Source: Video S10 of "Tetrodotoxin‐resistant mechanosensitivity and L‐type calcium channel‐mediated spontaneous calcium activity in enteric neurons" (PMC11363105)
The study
The authors image calcium in the enteric nervous system (ENS) of mouse gut explants from embryonic to adult stages, and test how channel blockers and mechanical stimulation affect it.

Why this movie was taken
It belongs to the pharmacology of a pinch test. E18.5 gut (duodenum, according to the matching figure) is gently pinched by hand with a blunt glass probe about 0.3 mm wide (roughly 400 Pa), in tetrodotoxin (1 µM), nicardipine (10 µM), 2-APB (100 µM) or GdCl3 (100 µM). Green is GCaMP6f, brighter when calcium rises, expressed in neural crest derivatives (neurons, glia, progenitors); some samples also express it in smooth muscle. The gut is held against the dish bottom. Pinching can shift the sample out of focus. Spinning disk confocal, 10x, 2 frames per second. A typed title card opens the movie; the drug clips probably follow one another, but their order and whether the clock restarts are unsure. Scale bar 100 µm; clock probably min:s.

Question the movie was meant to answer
Does calcium in the ENS change when the gut is pinched in the presence of each drug, and if so, where and when?

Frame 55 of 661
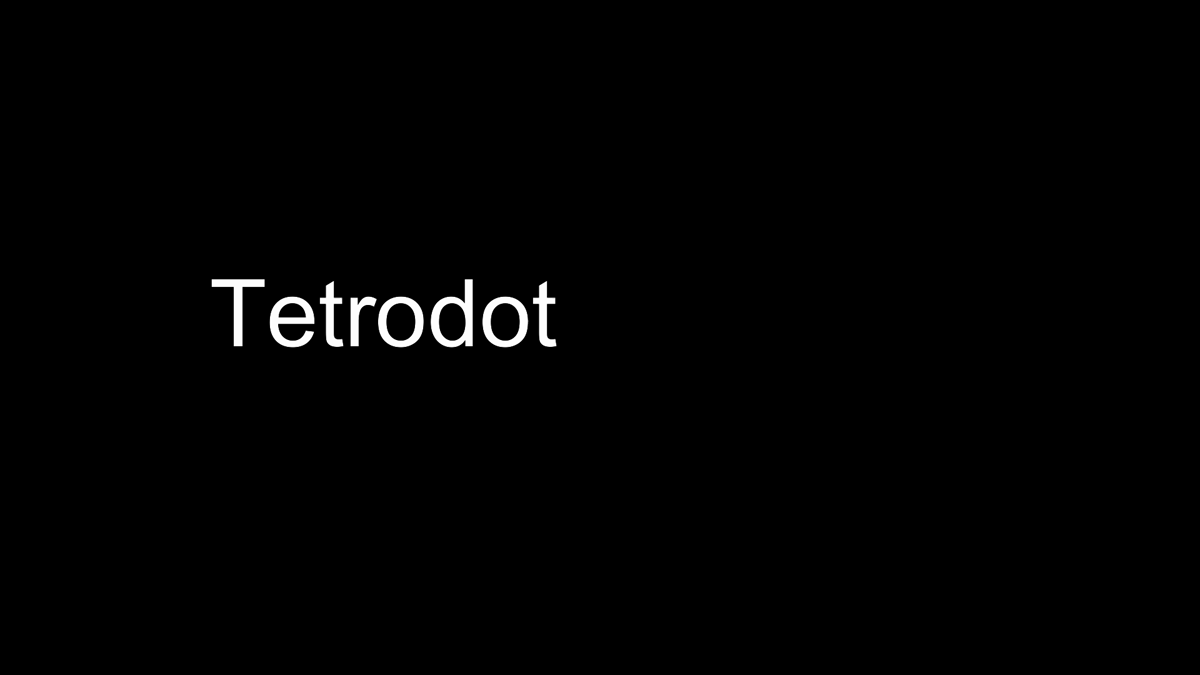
The enteric nervous system of the E18.5 mouse duodenum is a network of neural crest-derived neurons, glia and remaining progenitors, gathered into ganglia joined by nerve fibres, with the myenteric plexus lying between the two smooth muscle layers. Neurons fire sodium-driven action potentials that open voltage-gated calcium channels; stretch or pressure can also raise calcium through mechanosensitive channels or release from internal stores. GCaMP6f brightens as cytosolic calcium rises, in crest cells and, in some samples, muscle.

The pinch asks which route carries the mechanical response. Tetrodotoxin blocks most neuronal sodium channels, so a surviving response would not need TTX-sensitive spikes, though TTX-resistant channels could still contribute. Nicardipine blocks L-type calcium channels and should also quiet muscle contraction. 2-APB inhibits IP3 receptors, store-operated entry and several TRP channels, and gadolinium blocks many stretch-activated channels, including Piezo; neither is very selective.

No tissue is visible yet: the title card is still spelling out "Tetrodot", presumably tetrodotoxin, so the first clip should show gut with its spiking suppressed. Resting calcium, spontaneous activity and any pinch response cannot be judged here. Once the gut appears, the useful test is whether individual cells brighten in place, rather than shifting or changing focus under the probe.

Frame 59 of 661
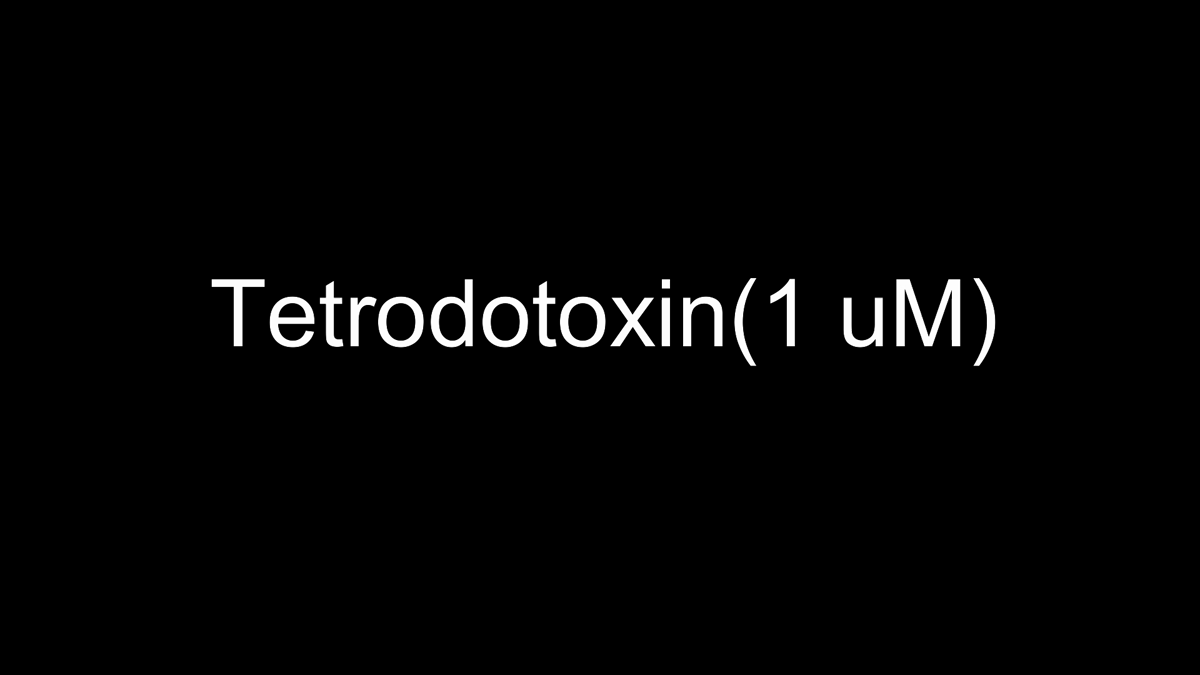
The gut is still out of view, so nothing can yet be said about calcium in its neurons, glia or muscle; the completed card only confirms that the first condition is tetrodotoxin at 1 µM. That dose is well above the nanomolar range that blocks TTX-sensitive sodium channels in other neurons, so spikes in most enteric neurons should be silenced if the drug has penetrated the explant. Nav1.5 would be largely blocked too, while Nav1.8 and Nav1.9 would be spared.

The toxin leaves calcium channels, mechanosensitive channels and internal stores available, and muscle can still contract myogenically. A pinch response confined to cells near the probe would therefore fit direct mechanical activation, whereas spread along the ganglia would need something other than TTX-sensitive spikes, such as glial or muscle signalling, or simply wider tissue strain.

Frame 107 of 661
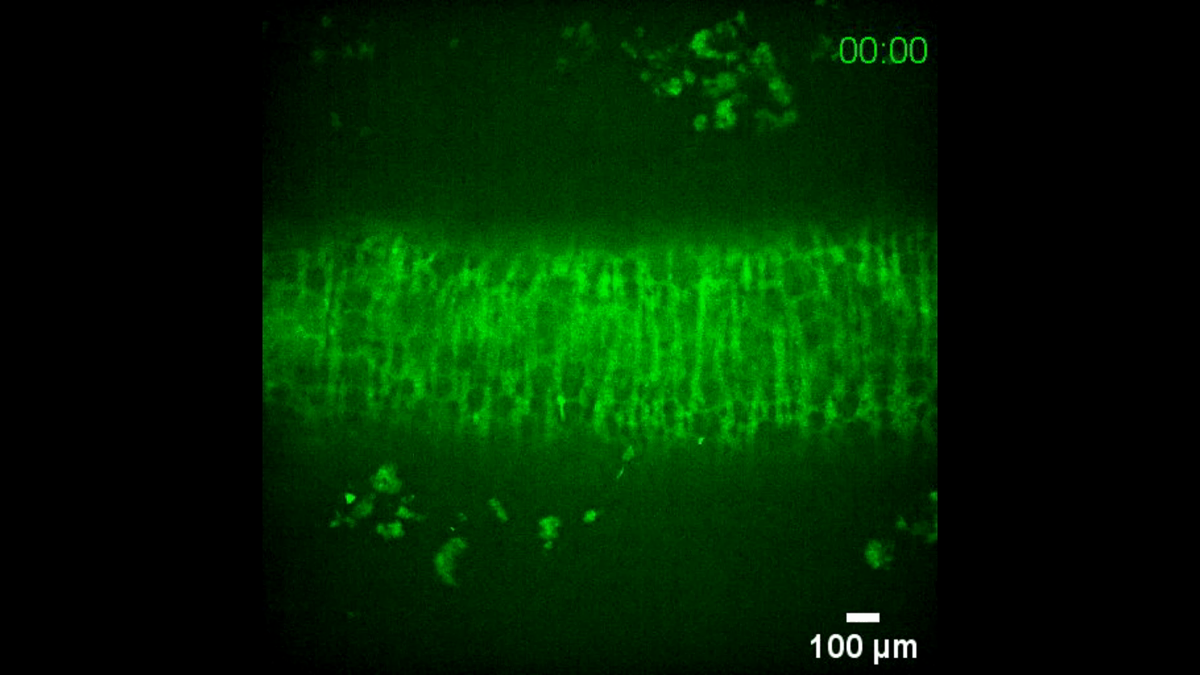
The enteric nervous system in tetrodotoxin is now visible at the start of its clip (00:00), as a crowded mesh of GCaMP6f-expressing crest cells wrapped around a gut segment roughly 0.6 mm across. Most of its strands run around the circumference, with shorter cross-links enclosing dark, unlabelled gaps. This fits the myenteric plexus, whose ganglia in mouse small intestine tend to align with the circular muscle. The haze between strands could be out-of-focus plexus or some muscle expression.

This is a starting level rather than a response: no probe or indentation is apparent, and one image cannot separate resting calcium from ongoing activity. GCaMP6f emits some light at rest, so visible strands need not be firing. The stronger signal along the middle may partly reflect the curved wall lying nearest focus. A pinch response should appear as brightening above this level within the same strands.

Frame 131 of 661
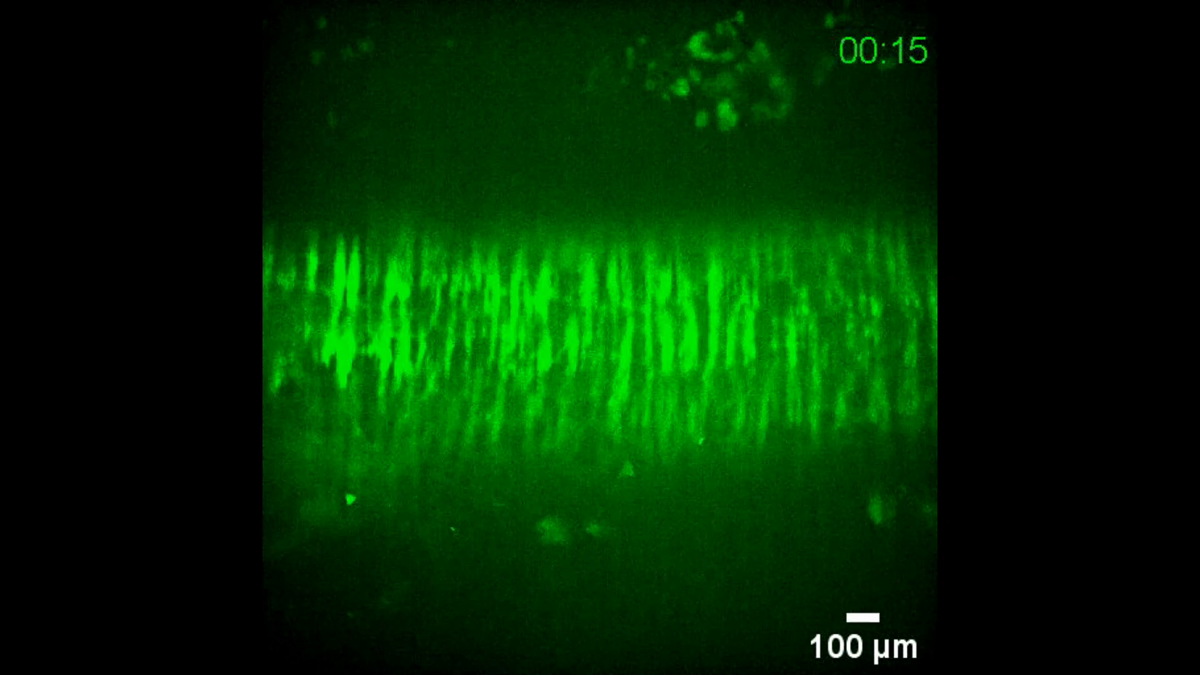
The enteric nervous system mounts what looks like a strong calcium response despite tetrodotoxin. The crest-cell network keeps nearly the same pattern and level until 00:12, but by 00:15 discrete circumferential strands, probably ganglia, far exceed their resting GCaMP6f signal. The pinch probably falls in this interval: material beside the gut abruptly blurs or shifts, and the open mesh gives way to long, streaked strands, though the probe itself is not visible.

Movement and focus clearly contribute, since pressing the gut flat could bring different ganglia into view, but blur alone should dim strands rather than make them this bright. The rise is strongest toward one end and along one side, yet spans well over a millimetre, more than the 0.3 mm probe. It therefore seems not to need TTX-sensitive spikes; calcium probably enters through mechanosensitive or voltage-gated channels, or leaves stores. Widespread strain could explain the extent without cell-to-cell spread, and circular muscle may add signal.

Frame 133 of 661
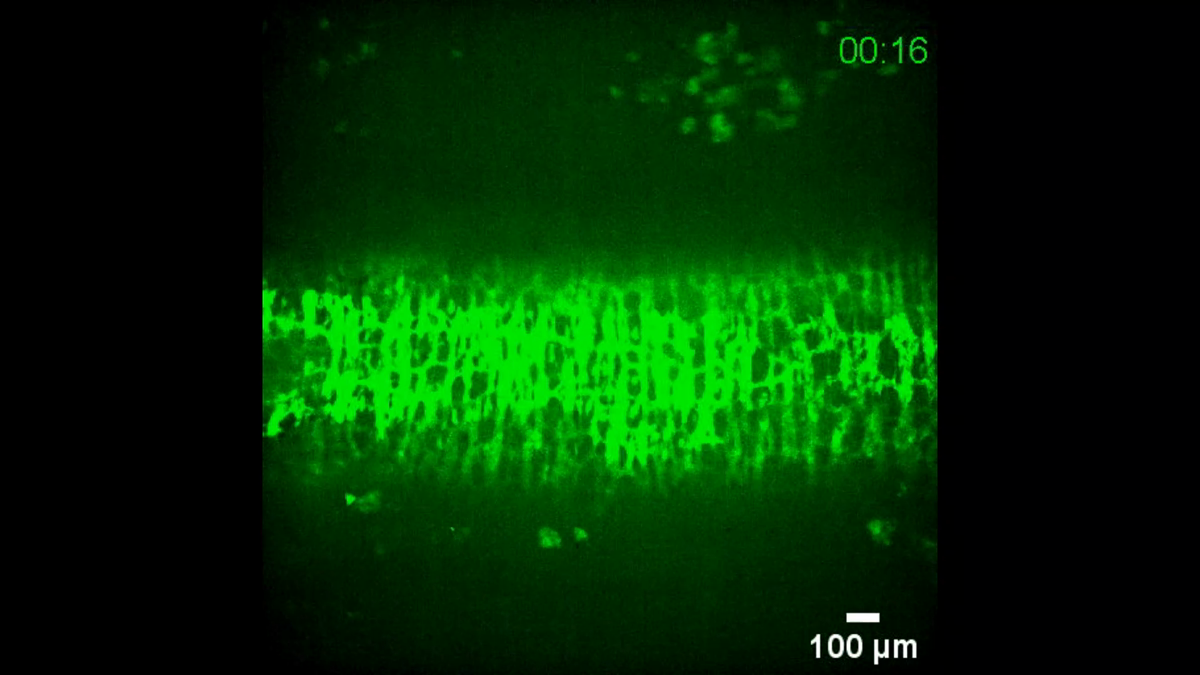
The enteric crest-cell network is now in a strong, shared calcium rise despite tetrodotoxin. Within about a second the circumferential strands and their cross-links reappear as a sharp mesh with dark gaps, far above the in-focus GCaMP6f level at rest. Returning focus alone cannot explain that excess, so the response looks real. The mesh pattern also places most of it in the plexus rather than in a continuous muscle sheet, though neurons and glia cannot be told apart. The long streaks in my last note were probably partly motion smear, as the whole gut has since slid sideways.

Calcium is highest through the middle and toward one end, and patchier at the other, over well over a millimetre. Such near-simultaneous activation fits tissue-wide strain opening mechanosensitive channels, perhaps amplified by calcium channels or store release; TTX-resistant signalling between cells remains possible. No travelling front is resolved, and because many strands saturate the display, the peak cannot be judged.

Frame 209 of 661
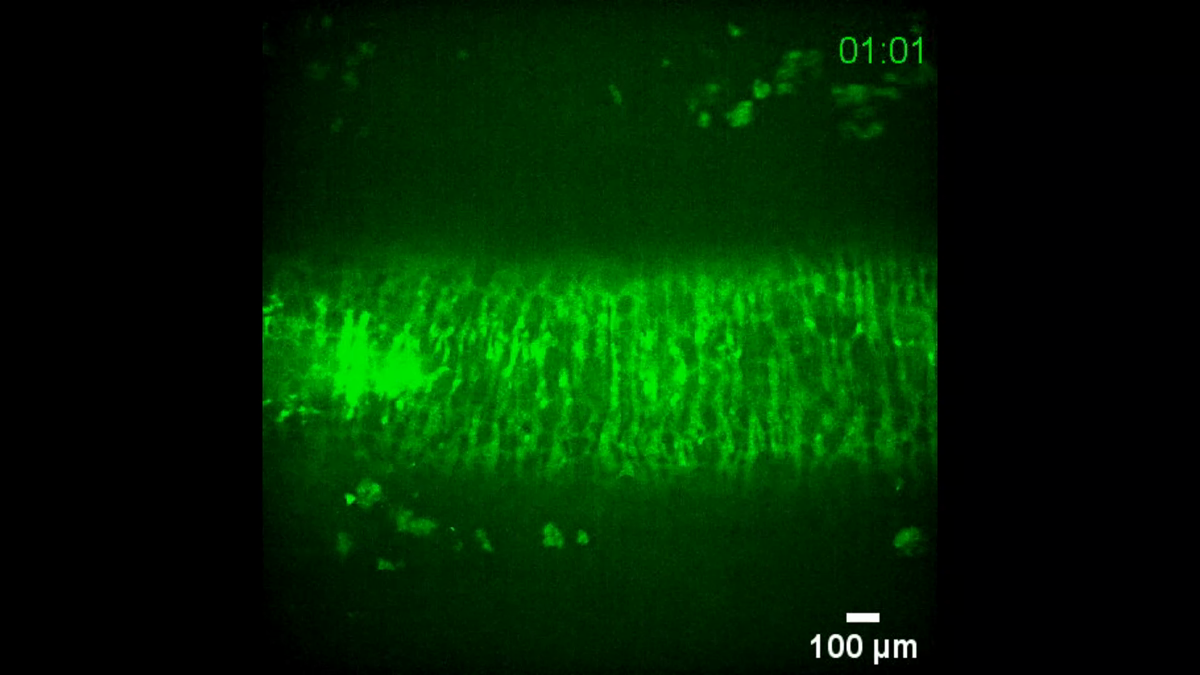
The enteric network recruits more crest cells after the first rise, then clears most of the calcium over tens of seconds, still in tetrodotoxin. Between 00:16 and about 00:21 the far end joins one to two seconds after the middle, and strands along one flank about three seconds after it. Activation therefore also travels away from the first bright region, at a few hundred micrometres per second or faster. Strain may explain the first rise, but this suggests spread without TTX-sensitive spikes, perhaps through ATP release, glial signalling or gap junctions; delayed intrinsic responses remain possible.

The wall responds too. From 00:16 to about 00:30 the strands draw together along the gut, leaving it about 5% shorter than before the pinch with little narrowing. This fits muscle contraction without TTX-sensitive nerve spikes, although slippage on the dish could contribute.

GCaMP6f falls steeply by about 00:39 and more slowly until 01:01. The strands move but stay sharp, so lost focus does not explain the fall, which probably reflects waning influx or release as pumps and stores remove calcium.

One patch near the other end stays saturated. At roughly 0.3 mm across it matches the probe, so it is probably the pinch site, with prolonged channel opening or membrane damage; local compression could add signal.

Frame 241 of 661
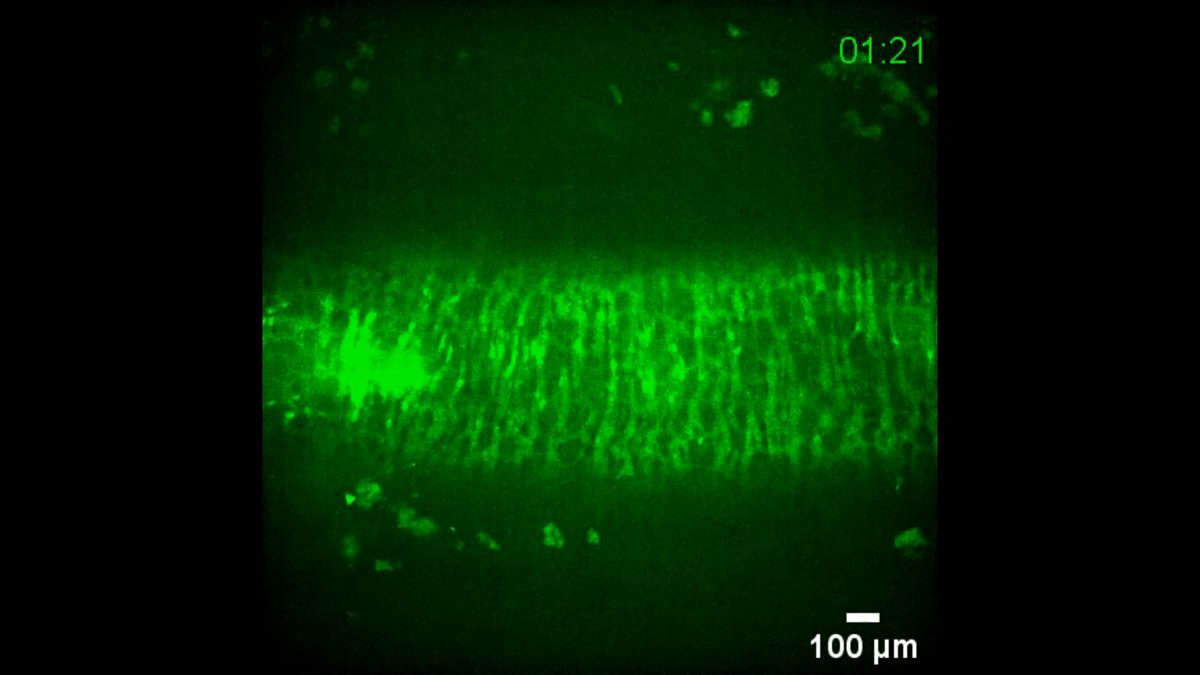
The enteric network has settled into the slow tail of its recovery, still in tetrodotoxin. Between 01:01 and 01:21, GCaMP6f dims only slightly in the circumferential strands, which hold their positions, so the crest cells are probably still pumping out or storing residual calcium; some bleaching could contribute. No second wave or fresh recruitment appears, which suggests the pinch produced one long transient rather than sustained network activity.

The presumed pinch site behaves differently. Its core stays saturated more than a minute after the rise began, while its margin draws in slightly as bordering cells dim. Piezo channels usually inactivate within a fraction of a second, so their brief opening alone would not explain this. Continued calcium entry through damaged membranes, store-operated channels or lasting strain is more likely. Fully ruptured cells should lose their cytosolic reporter, so many here are probably injured or overloaded rather than lysed, although saturation may hide a partial fall.

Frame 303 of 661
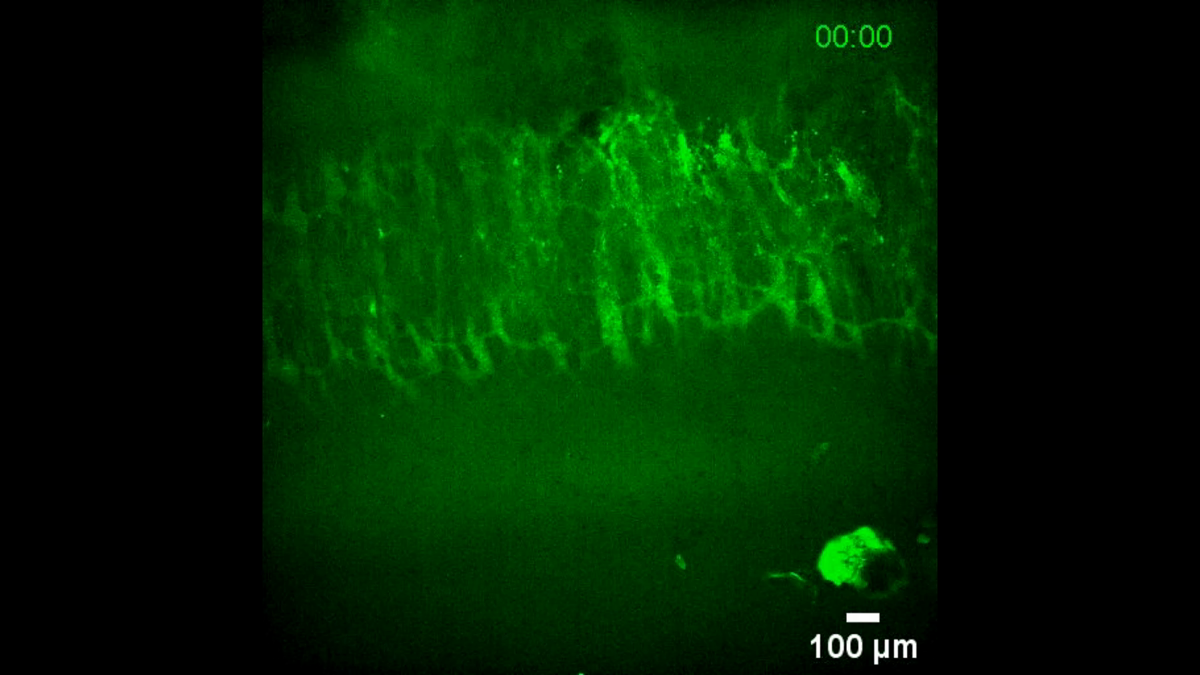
The enteric network now belongs to a different duodenum, at the start of its clip (00:00) in nicardipine, so differences from the tetrodotoxin sample are not a response over time. Sodium spikes should be available again, while L-type calcium channels are blocked. That should relax the muscle and remove one neuronal entry route, leaving N-type and other calcium channels, mechanosensitive channels and internal stores; at 10 µM, though, nicardipine may not be purely L-type selective.

The crest cells form broad circumferential strands, probably ganglia, joined by thin fibres that are clearest along one flank. GCaMP6f is uneven: one half of the segment and a few spots along the opposite border are already bright. These spots could be active cells, cells injured in dissection, or uneven expression and focus, so a pinch response must exceed this starting pattern. No pinch is evident yet. If a wide, lasting wave appears, L-type channels and muscle contraction are unlikely to be essential for it.

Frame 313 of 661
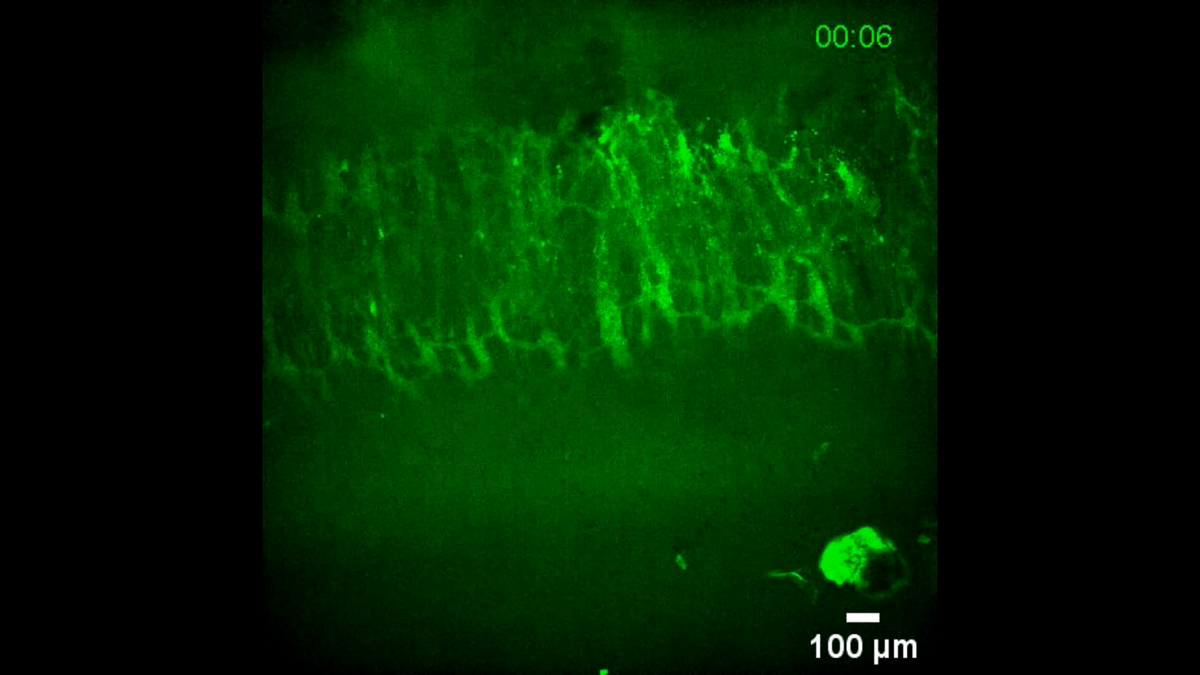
The duodenal network stays at rest in nicardipine from 00:00 to 00:06. GCaMP6f keeps the same pattern in the ganglion-like strands and the fibres joining them, with no lasting rise, spreading wave or sign of the pinch. The strong spots along the far border also stay bright and in place. They therefore look less like cells firing brief calcium transients and more like high expression, better focus or cells with chronically raised calcium, perhaps injured in dissection.

The gut wall barely moves and the gaps between strands keep their shape, so no contraction is evident. Nicardipine would be expected to produce this by blocking the L-type channels that muscle uses to contract, but six seconds could simply fall between contractions. Spikes are still possible here, yet single-cell transients may be too brief or small to resolve at this magnification. This quiet stretch gives a stable baseline for judging the pinch.

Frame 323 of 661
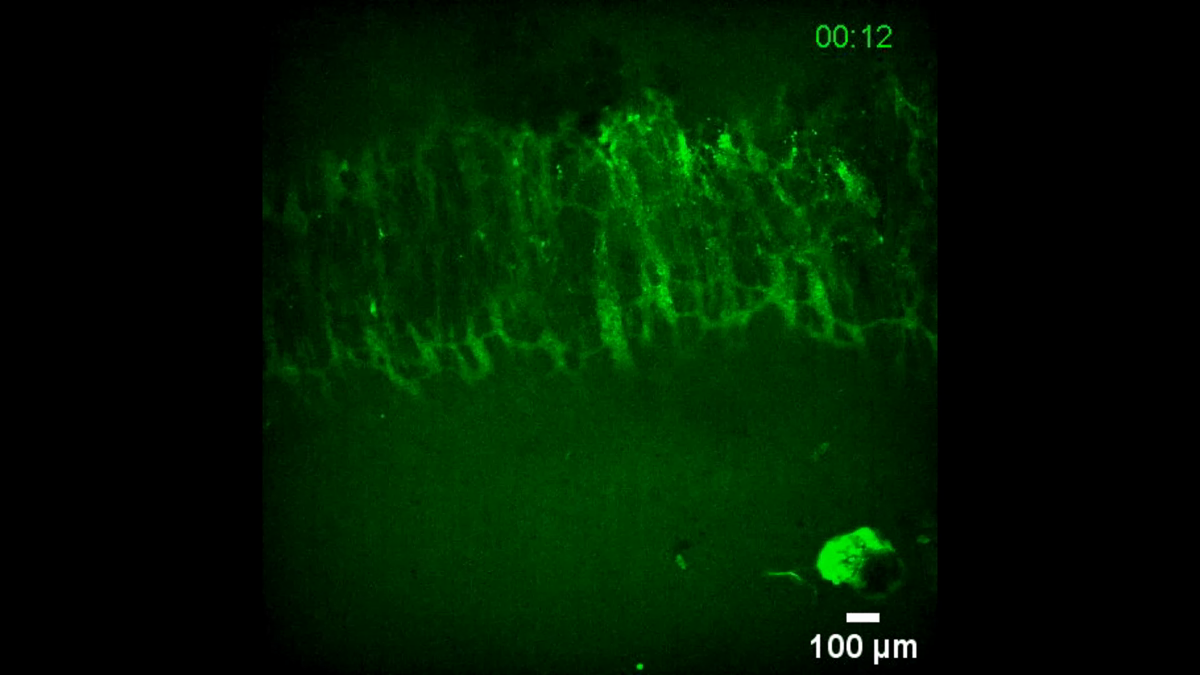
The duodenal crest-cell network is still at rest in nicardipine at 00:12, with no sign yet of a pinch response. The ganglion-like strands and the thin fibres joining them keep their positions and relative GCaMP6f levels, and no cell or ganglion brightens lastingly above its neighbours. The overall dimming just after 00:06 should not be read as calcium leaving the cells, because the cell-free bath beside the gut darkens with it, pointing to a drop in stray light.

The gut wall has now stayed almost still for about twelve seconds. That strengthens the case for quiet muscle under L-type block, although slow contractions at this age could still be missed. The strong cells along the far border remain steady too, again favouring high expression, focus or chronically raised calcium over brief firing. With less background haze, a later rise within the strands should be easier to recognise.

